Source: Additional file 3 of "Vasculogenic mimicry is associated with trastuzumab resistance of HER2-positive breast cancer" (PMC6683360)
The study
The authors ask whether HER2-positive breast cancer cells take on blood-vessel-like features in connection with trastuzumab treatment or resistance. One test is the tube formation assay: cells are seeded on Matrigel (a basement-membrane gel) in medium containing EGF, FGF2, IGF1 and VEGF. A tube is defined as a linear sequence of cells linking two nodes. Several small molecules were tested in this assay.

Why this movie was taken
It follows the assay over time with one of these molecules, salinomycin. The cells are MDA-MB-361, a human HER2-positive breast cancer line with primary resistance to trastuzumab, pretreated for 2 h with 4 µM salinomycin and filmed with the drug still present. A companion movie (Additional file 2) shows DMSO-treated cells. Single panel, phase contrast, no fluorescent marker. Frames every 2 min 30 s, from 15 min after seeding up to 14 h. No clock or scale bar in the frames.

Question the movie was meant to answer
How do the cells' shape, movement and arrangement on Matrigel develop over time in the presence of salinomycin?

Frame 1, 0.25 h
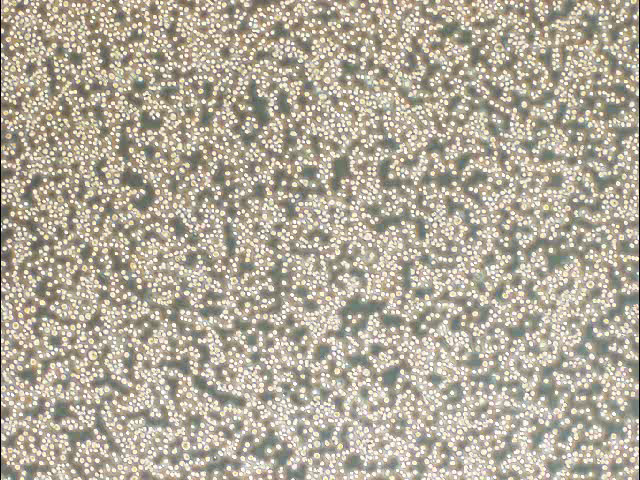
The system is a population of MDA-MB-361 breast cancer cells, epithelial cells driven by HER2, newly settled on Matrigel, a soft gel rich in laminin and collagen IV. In other cells that form tubes on this gel, integrins grip the matrix, actomyosin pulls on it, and cells elongate and move toward neighbours. Cadherin contacts then hold them in cords between nodes, leaving empty gel between. EGF, FGF2, IGF1 and VEGF in the medium should favour motility and survival. Salinomycin, an ionophore that carries potassium across membranes, is known from other work to disturb ion balance and mitochondria and to be toxic to stem-like cancer cells. The movie asks which of these steps the cells can still carry out with the drug present.

At 15 min the cells have barely begun to engage the gel: nearly all are round and strongly refractile, as expected of cells not yet flattened, and no protrusions are resolved at this magnification. They lie densely, mostly as separate bodies, with many touching by crowding. The irregular bare patches probably reflect uneven settling, not organised retraction, since no cords or nodes border them. Roundness this early is normal after seeding, so it cannot yet be attributed to salinomycin; nor does brightness alone prove viability.

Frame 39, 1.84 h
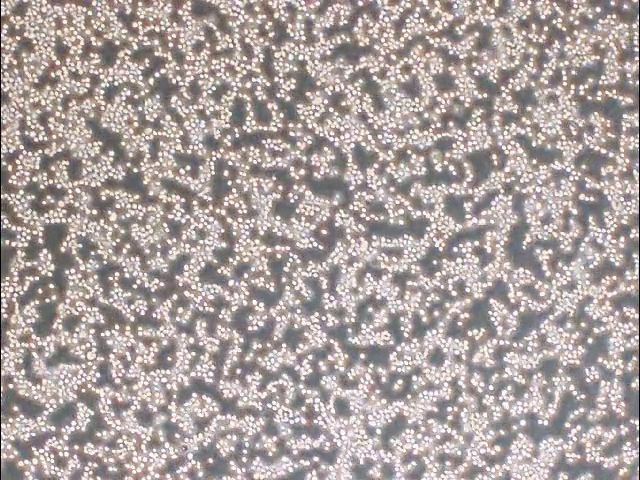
The cells are drawing together into small clumps and short, irregular strands, so adhesion and some movement still work with salinomycin present. Spaces that were narrow and scattered at 15 min have widened and begun to join, while the cells beside them are packed more closely. Roughly half of this opening happens before about 0.8 h, when cells also shuffle most from frame to frame. After that the pace falls, but the clumps are still being rebuilt: many early gaps close or shift, and the pattern at 1.84 h only partly resembles the one an hour earlier.

Cadherin contacts probably hold cells that meet, and weak cortical contraction or pulling on the soft gel could bring them closer. Passive rolling and settling may explain part of the fast early phase. In the companion DMSO movie, cells open a similar share of the gel by this time, so this first clumping gives no sign of a salinomycin effect.

The cells stay round and refractile, with no resolved elongation or spreading, and the strands look like beads in contact rather than tubes linking clear nodes. Control cells are also still mostly round here, so roundness at this stage cannot be put down to the drug.

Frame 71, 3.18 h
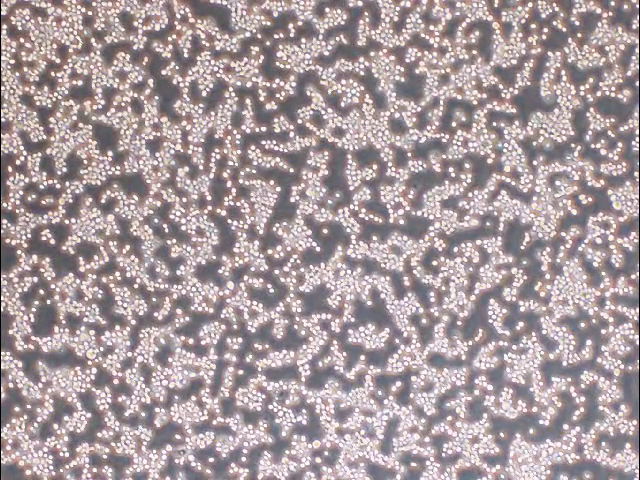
The cells keep consolidating into denser clumps, and the bare gel between them widens and joins into winding channels. The change is gradual, without the fast early phase, and many larger gaps keep their positions while their edges shift. This suggests local retraction, with neighbours drawing closer, more than long-distance travel. A lone cell in a central gap stays almost in place over the later part of the interval while clusters around it tighten, which fits movement that depends largely on cell contact.

Cadherin adhesion and cortical tension would be enough to produce this: cells that gain contact area round up together, and thin bridges give way as clumps tighten. Traction through the gel could add to it, but cannot be seen here.

The strands are still rows or broad bands of round, refractile cells, without resolved elongation or consistently defined nodes. Most control cells in DMSO are equally round now, yet they have already pulled back to open about a quarter of the gel, against a fifth here. What begins to separate the two movies is therefore how far groups contract, more than the shape of single cells. Salinomycin is a plausible cause, although the control was also seeded somewhat more densely.

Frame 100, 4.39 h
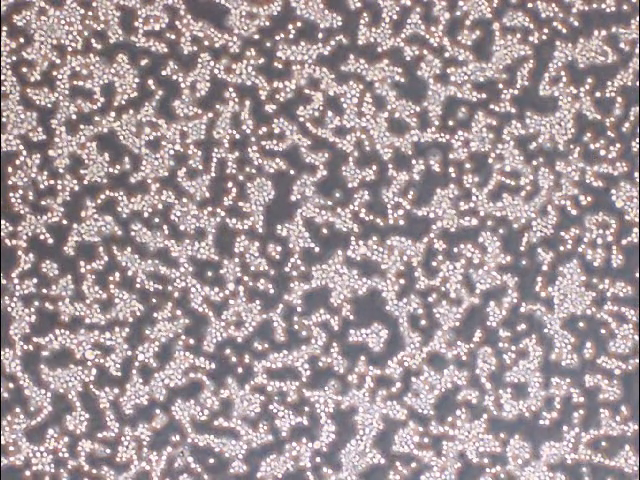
The cells are still consolidating, and the sheet is now breaking into separate islands and short branched bands as thin connections between clumps are lost. Left of centre, a loose, tapering group rounds into a compact knob with a short row of cells trailing from it, while the gel beside it clears. Farther left, a nearly continuous patch resolves into separate slanting clusters, mostly between about 3.6 and 4 h. Elsewhere the gaps widen steadily.

This fits cell–cell cohesion and cortical tension outcompeting adhesion to the gel: cells probably maximise contact with neighbours, and weakly joined bridges part. A small island below centre stays in place as the gel around it widens, and lone cells in gaps also move little, so long-range attraction or migration looks weak.

Cells remain round and refractile with no resolved elongation, so the narrow rows are chains of touching cells, some possibly remnants of thinning bands. In DMSO, mostly round cells have by now gathered into thick bands that meet at broad junctions around wide, smooth gaps. Roundness alone therefore does not prevent a cord pattern; with salinomycin, the cells fall short in gathering into strong, continuous bands.

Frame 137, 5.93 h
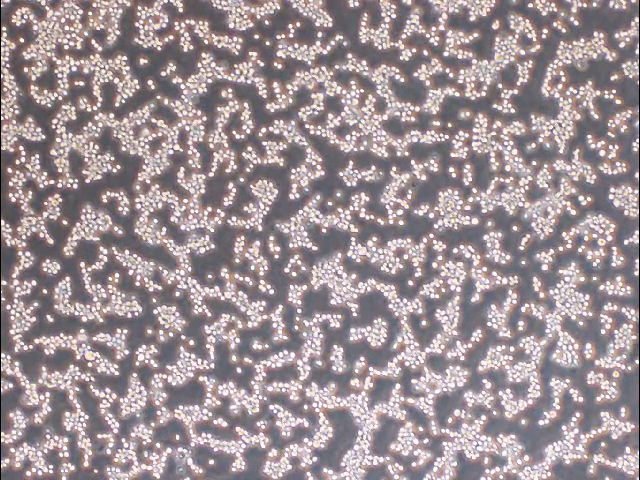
The cells are still coarsening into compact islands and short branched bands, but more slowly. The broad layout from 4.4 h is still recognisable, yet it is not settled: links between groups go on parting and cluster outlines change across the field. Left of centre, a loose slanting cluster draws in, mainly by about 5.2 h, and ends as a rounded island ringed by bare gel. The compact knob above it keeps its place and its curved tail of cells. Such rounding is what cadherin adhesion and cortical tension would probably produce once a group is freed from its neighbours.

Not every link fails: a diagonal band beside that island stays continuous throughout, so fragmentation is selective. Bands several cells wide probably share the load over more contacts. A pocket near the lower edge also opens further as its borders draw back.

Small groups in the gaps barely travel, and cells remain round, with no resolved elongation. The surviving bands therefore look like cohesive remnants rather than tubes built by cells reaching between nodes. Control cells in DMSO are pulling back about twice as fast over the same period, into thicker connected bands, so contraction of the groups looks weaker with salinomycin.

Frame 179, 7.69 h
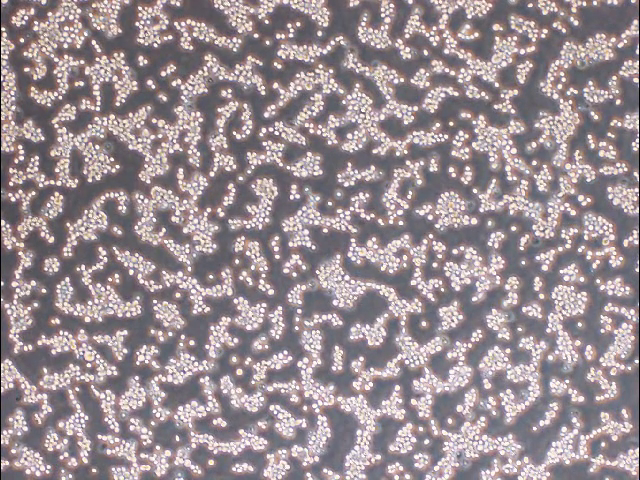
The population is still coarsening slowly, but most larger groups now hold their place, so the pattern looks close to a mechanical stalemate between cohesion and whatever weak grip the cells have on the gel. To the left, the isolated island and the L-shaped cluster beside it barely move while packing tighter. Right of centre, broader patches draw into rounder islands as the gel around them clears.

Contact can also add links: on the far left, a slanting island joins a small arc of cells beside it, forming one mass with a curved tail. Short-range rounding or rolling probably suffices, since neither group travels far. The diagonal band persists, but its lower end now stands apart from the cluster beyond, so even broad bands lose connections.

The cells remain round and refractile, without resolved elongation, about 7.5 h after seeding. Control cells in DMSO are still mostly round too, so persistent roundness probably belongs to this line on this gel. A few narrow links in the control hold drawn-out cells, which are not resolved here. The clearer difference is that control groups keep merging into wide junctions and bands, while these remain small and separate. Refractility alone does not establish viability.

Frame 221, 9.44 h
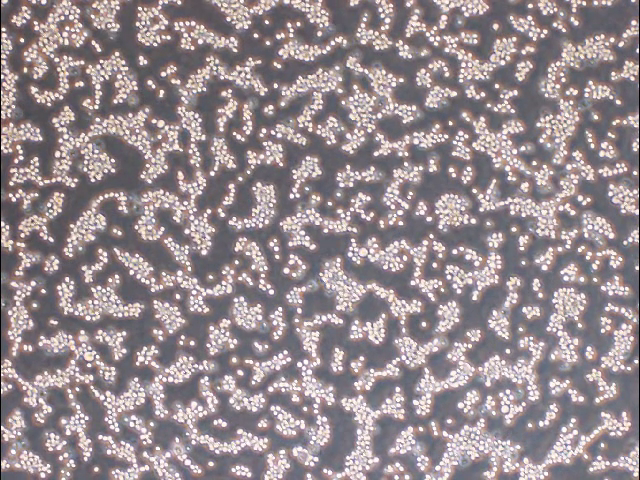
The cells are still held together by contact and are slowly tightening, and links now form mainly when clusters change shape. Above the central gap, a cluster sends a short row of cells downward, and by about 8.9 h the row reaches a small group in the gap that has hardly moved. Other lone cells in that gap stay where they were; across the field, isolated cells typically shift by only about a quarter of a cell diameter in this interval. The link is therefore better explained by a cluster deforming than by stray cells crawling to it.

The knob left of centre thickens toward an oblong but keeps a foot of cells along its base, as partial tightening under cell–cell adhesion and cortical tension would predict. Right of centre, a looped patch thins into a curved band, so groups do not all become round. The large islands stay in place.

A body at the end of a central band rounds up to about one and a half times the width of its neighbours, with a smooth, bright outline by about 9.2 h. Swelling and mitotic rounding are both possible. Individual cells otherwise remain round, with no resolved elongation.

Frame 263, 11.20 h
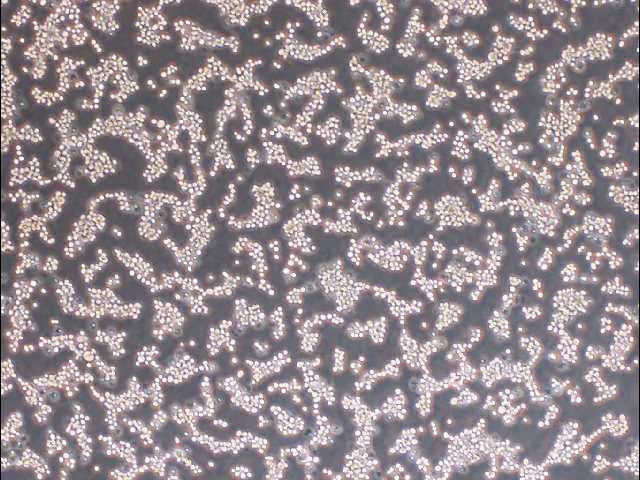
Individual cells are now visibly breaking down while the clusters shift only over short distances. The enlarged body at the end of the central band loses its smooth outline at about 9.6 h, bubbles for roughly half an hour and leaves pale material with dark spots by about 10.2 h. This looks like a dying cell blebbing rather than a division, since no two round daughters appear. More pale, low-contrast bodies, some with dark centres, collect around cluster edges; a refocus near 10.1 h makes them easier to see. Salinomycin causes apoptotic changes in other breast cancer lines (PMC3446972), but similar bodies also occur in the DMSO movie, apparently fewer, so they are not specific to the drug.

Links are both made and lost. The island that had sent a row into the central gap lets go of it by about 10.5 h, leaving a few cells behind, and draws toward its upper-left neighbour to form one short band. Left of centre, a slanting row and the cluster beside it close into a V. Cadherin contacts and cortical tension could explain both the joining and the release.

Open gel hardly increases after about 10 h, so coarsening is close to a halt. Most cells remain round and bright, with no resolved elongation.

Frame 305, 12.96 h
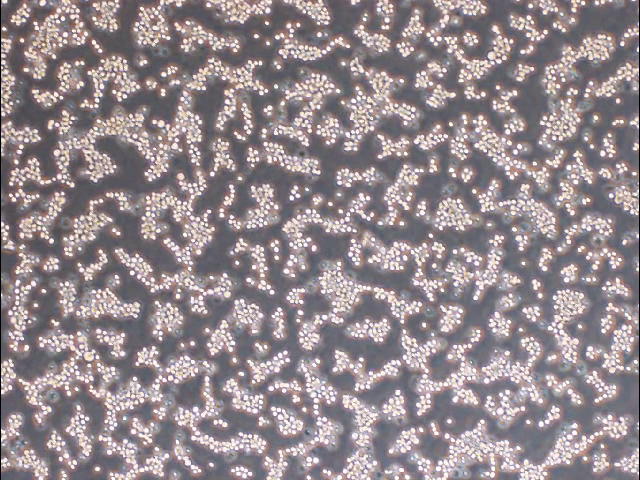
The cells still join over short distances, but the overall pattern has nearly stopped coarsening: open gel stays constant, and local fusions are about balanced by links that part. Near the centre, a C-shaped cluster and the short group beside it close their gap by about 12.1 h and form one arched band. Below centre, a few small groups link with a slanting row into a shallow V. Left of centre, the earlier V partly fills in as its arms draw together. Cadherin contacts and cortical tension probably still drive this, while the larger islands and most gaps keep their places. Control cells in DMSO are still opening gel slowly at this stage.

Pale, low-contrast bodies with dark centres become more evident at cluster edges and in gaps on both sides of the field. Right of centre, one emerges from the edge of a cluster into bare gel within about 15 min near 11.4 h, about twice as wide as its bright neighbours, and then stays put. Such rapid ballooning fits a dying cell better than gradual flattening, though no viability marker confirms it, and the control shows that some arise without salinomycin.

Most cells stay round at nearly 13 h, with no resolved elongation; the new links are rows of touching bodies, probably made by aggregation rather than by cells reaching between nodes.

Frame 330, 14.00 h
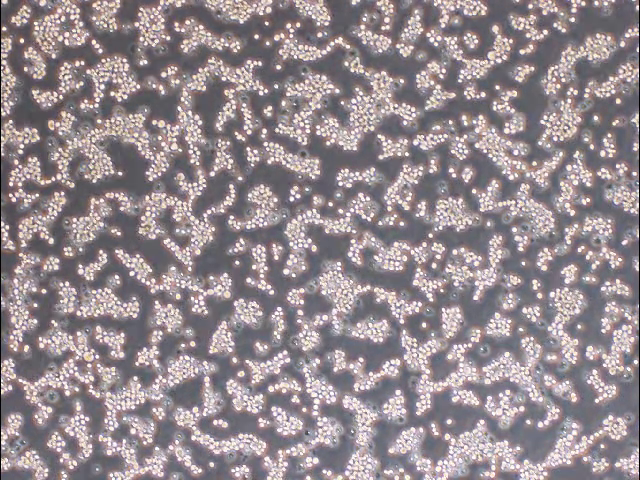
The cells end the movie with a nearly static pattern, still joining and parting over short distances while more of them lose refractility. Above centre, a small cluster merges with the larger mass beside it, closing the gap between two big islands from below. Left of centre, a short row of cells swings toward the neighbouring island and touches it by the end. Below that, a lobed group tightens early into a compact wedge and draws away from its neighbour. Cadherin adhesion and cortical tension would probably explain both the joining and the parting.

Pale bodies with dark centres are now numerous at cluster edges and in gaps across the field, beside cells that stay bright and sharp. A refocus near 13.5 h sharpens them, but some are new: at about 13.1 h one swells out of a left-hand cluster and sits beside it as a wide, pale disc. This favours cell death, plausibly raised by salinomycin, since the control also has such bodies but apparently fewer.

At 14 h most cells remain round with no resolved elongation, and they lie in many small islands and beaded bands. In DMSO, mostly round cells have instead cleared over half of the gel and gathered into large clusters, many joined by thick cords. Weaker contraction into connected bands, rather than roundness itself, is thus the main difference seen with salinomycin; the control's denser seeding could contribute.

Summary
MDA-MB-361 cells on Matrigel can bind neighbours, draw together and open bare gel between them. With salinomycin present, they began this but stopped at small islands. At 0.25 h they were dense, round and mostly separate. They clumped fastest in the first half hour or so, probably helped by passive settling, and by 1.84 h had opened about as much gel as DMSO controls. The movies then diverged. Here the gel opened slowly into winding channels (3.18 h), weak bridges parted from about 4 h onward, and islands and short bands largely held their places from about 7.7 h. Open gel levelled off near 35% after about 10 h, with local fusions balanced by partings. Control cells went on contracting into thick bands and large clusters, clearing about 54% of the gel by 14 h. Isolated cells here barely moved. Cadherin adhesion and cortical tension would probably explain both joining and parting; traction through the gel may contribute. Pale, dark-centred bodies accumulated, and some cells were seen to swell and bubble or balloon out of clusters, while most stayed round and refractile.

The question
The movie answers the question clearly for cell groups, and only partly for single cells. Arrangement changes from a dense scatter (0.25 h) to a broken mesh (3.18 h), then to islands and beaded bands (7.69 to 14.00 h). Movement is fast at first, then slow and short-range: lone cells typically shift by a fraction of a cell diameter over nearly 2 h. Shape hardly changes, although fine protrusions would be missed at this magnification. Control cells are mostly round too, apart from a few drawn-out cells in narrow links, so roundness is not a clear drug effect. What differs is coarsening: controls form fewer, larger groups, many joined by thick cords, while treated cells form no clear, lasting node-and-cord network, though short tube-like links cannot be excluded. This fits salinomycin limiting the later contraction and joining. It is one movie per condition, and the control started with roughly 15% more cells in view, which could also favour a connected pattern.

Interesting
First, treated and control cells start alike and separate after about 2 h. Early clumping may need only contact and settling, while later coarsening needs active contraction or traction that salinomycin weakens. Confidence in the divergence is high, in the mechanism low. Matched seeding densities, beads in the gel to measure traction, myosin inhibition and drug washout would test it.

Second, one enlarged cell bubbled for about half an hour near 9.6 to 10.1 h and turned pale, and other pale bodies swelled out of clusters within about 15 min (11.4 and 13.1 h). This looks like cell death. Similar bodies in DMSO show that some arises without the drug. Confidence is moderate to high that cells are dying, moderate that death is raised by salinomycin. Propidium iodide with a caspase-3/7 reporter in both conditions would settle it.

Third, cells cohere for 14 h while remaining round in both movies. The cords this line builds may therefore come mostly from collective aggregation rather than elongation of single cells, unlike endothelial tubes. E-cadherin blockade and actin staining at higher magnification would help.

